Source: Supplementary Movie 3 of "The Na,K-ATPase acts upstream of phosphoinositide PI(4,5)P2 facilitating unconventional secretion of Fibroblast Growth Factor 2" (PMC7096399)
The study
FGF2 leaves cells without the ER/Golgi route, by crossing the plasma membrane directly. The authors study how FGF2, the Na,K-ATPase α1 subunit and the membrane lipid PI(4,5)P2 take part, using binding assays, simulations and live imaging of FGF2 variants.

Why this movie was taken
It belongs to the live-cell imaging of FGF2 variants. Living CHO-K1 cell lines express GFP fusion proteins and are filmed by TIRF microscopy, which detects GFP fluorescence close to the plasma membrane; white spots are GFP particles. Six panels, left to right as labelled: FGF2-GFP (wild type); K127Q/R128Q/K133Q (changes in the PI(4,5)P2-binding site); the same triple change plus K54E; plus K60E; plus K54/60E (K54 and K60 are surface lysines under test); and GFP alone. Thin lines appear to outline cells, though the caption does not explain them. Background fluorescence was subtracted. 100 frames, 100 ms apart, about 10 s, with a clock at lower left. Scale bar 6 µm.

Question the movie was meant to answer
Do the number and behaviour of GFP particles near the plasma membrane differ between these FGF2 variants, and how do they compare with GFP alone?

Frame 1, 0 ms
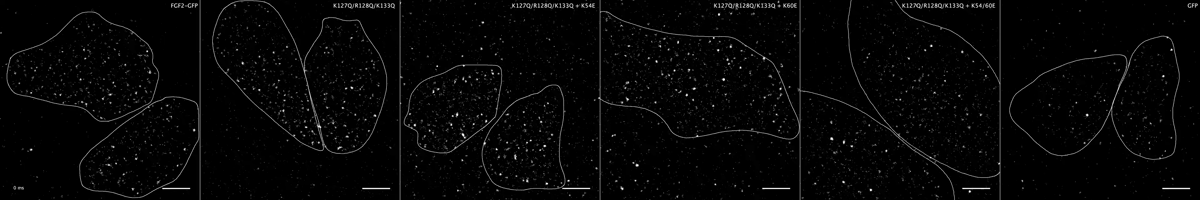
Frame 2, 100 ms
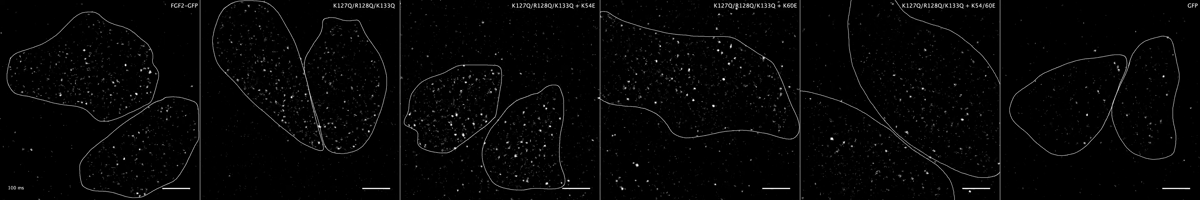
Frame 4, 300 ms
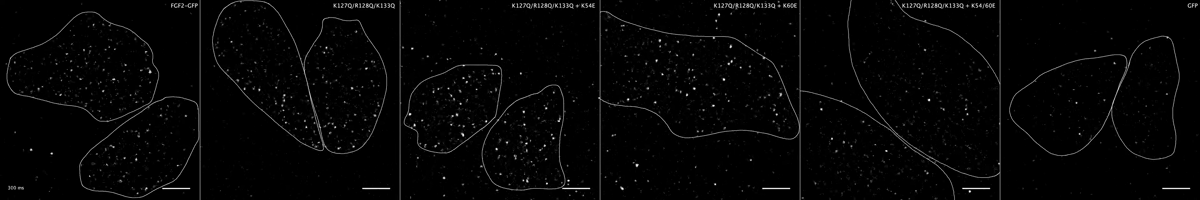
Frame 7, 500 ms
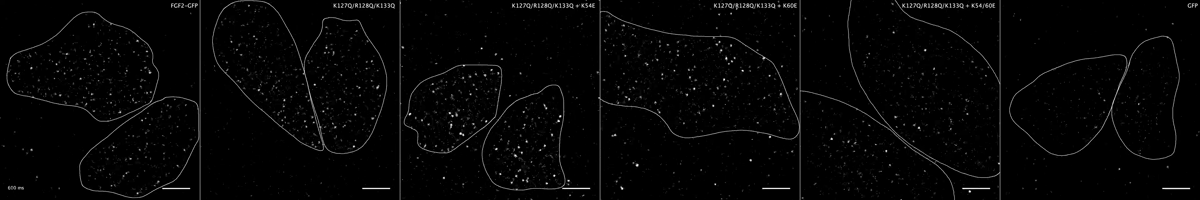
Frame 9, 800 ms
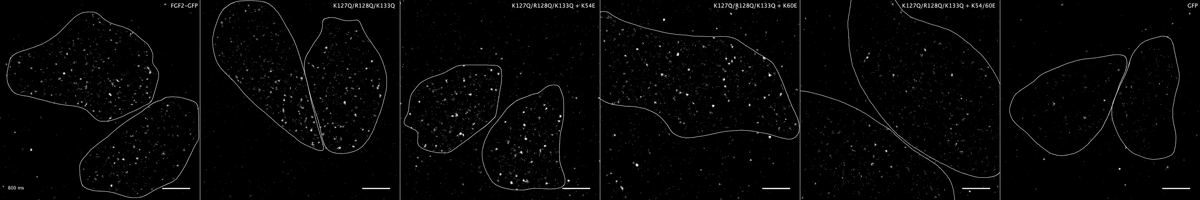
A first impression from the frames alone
Reversing both lysines lowers particle number more than either single change, suggesting redundant contacts. Frames/notes: K54E and K60E start at about 40 and 29 particles per 100 µm², while the double variant starts at about 17, already in the first frame. Its share of particles lasting at least 0.5 s is also lower, 18% against 28 to 37%. Inference: K54 and K60 may back each other up, so one is enough for capture. The deficit is there before any bleaching, so it is not a decay effect, but lower expression or a misfolded protein could also cause it.

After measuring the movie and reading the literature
Double lysine mutant shows fewest FGF2 membrane spots
Changing two surface lysines of FGF2 together leaves fewer fluorescent spots at the cell membrane than changing either one; the source paper already plots this across many cells, and its binding tests show that each lysine matters alone, so they are not simple spares for each other.

First, what could not be tested: expression in these cells (diffuse signal removed), many cells per variant, and α1 binding of the exact proteins filmed. And what came out against the idea: each lysine matters alone in binding assays.

FGF2 must reach the inner face of the plasma membrane before crossing it. In this film, FGF2 already altered at its PI(4,5)P2 site carries K54E, K60E or both. The first reader saw fewer particles in the double mutant and proposed that the lysines back each other up.

The count is real. In Movie 3, 2 of 2 double-mutant cells have lower density than 3 of 3 single-mutant cells, from frame 1 and over the whole film, at three thresholds. In Movie 2, without the PI(4,5)P2-site change, 2 of 2 lie below 4 of 4. Each variant is one field, so this describes the shown cells only.

Several measurements weaken it. Double-mutant cells are larger, so raw spots per cell are not fewer than in K54E at the low threshold. Spots outside cells are commoner in the single-mutant panels; subtracting them almost closes the early gap to K60E. In Movie 2, GFP alone outscores wild type in frame 1, and both singles outscore wild type, unlike the normalised data. Double-mutant particles also leave sooner in Movie 3 (chance-corrected survival to 0.5 s 0.44/0.47 against 0.61-0.63), but not in Movie 2, where one GFP cell gives 0.70.

The paper already does the controlled experiment. Normalised for area and expression, the singles score 0.98 and 0.94 and the double 0.68 (Fig. 8b). Melting temperature and heparin binding are similar, against misfolding.

Strict redundancy fails: each single change cuts AlphaScreen binding to about 40%, both to about 5%; pull-downs agree that both matter and the double is worst. Without the PI(4,5)P2-site change, K54E alone lowers recruitment and K60E alone lowers secretion. The better reading is two co-operating contacts, with recruitment tolerating partial loss of binding; that last step is inference, and a general charge effect is not excluded.

The one point not discussed in print is additivity. With the PI(4,5)P2 site changed, the double falls below what the singles predict (0.51 against 0.79), but this is arithmetic on printed means with wide uncertainty. A later paper extends the interface to C77.

Verdict: confirmed, already plotted in the source paper; partial compensation in cells is possible, full redundancy is contradicted.

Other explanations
1. Strict redundancy, one lysine fully enough for capture. For: singles n.s. in Fig. 8b. Against: single-mutant binding, K54E in Fig. 8a. About 10%.
2. Expression, cell size, background and choice of field. For: larger double cells, no raw per-cell deficit against K54E at the low threshold, unequal outside spots, Movie 2 controls out of order. Against: the published many-cell data normalised to area and expression keep the order. It probably sets much of the size of the gap in the film (1.4- to 2-fold in frame 1, up to 4.5-fold in threshold-25 means, v about 1.4-fold published), but about 10% as whole explanation.
3. General charge reversal: two lysines to glutamates shift net charge by four and may weaken contact with the negative inner leaflet, not α1 in particular. Not separated by the films. PI(4,5)P2-dependent oligomerisation of the double looks similar, which speaks partly against. About 8%.
4. Misfolding. Against: melting temperature and heparin binding similar; limits: no triple change in those proteins, and an extra lower band in the double. About 2%.

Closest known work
Nearest: PMC7096399 (source, opened): same variants, assay and order, plus binding and folding controls; what is left is only that it does not discuss additivity and does not plot duration. PMC10945597 (eLife 2024, opened at matching passages): confirms K54/60E is impaired in α1 binding and adds C77 to the interface; no single K54E/K60E comparison in the passages read. PMC9010882 (opened by word search): no match for K54 or K60. PMC5601999, PMC12669245 (search abstracts only, not opened): later PI(4,5)P2-driven steps.

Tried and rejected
Bleaching as cause: rejected, order present in frame 1. Dimness or chance occupancy as sole cause of shorter duration: rejected for Movie 3 by brightness matching with chance correction, also in frames 31-100 (0.41/0.44 v 0.59-0.65), but no repeat in Movie 2. Chance linking: shuffled frames give far fewer long tracks. Frame-1 density as an expression-free measure: rejected, GFP alone outscores wild type in Movie 2. Difference peaks near frames 30, 60 and 90 suggest video key frames shared by all panels, so absolute durations are unsafe. In a check the Movie 2 region named 'dbl b' was the area outside GFP cells; corrected in checks.

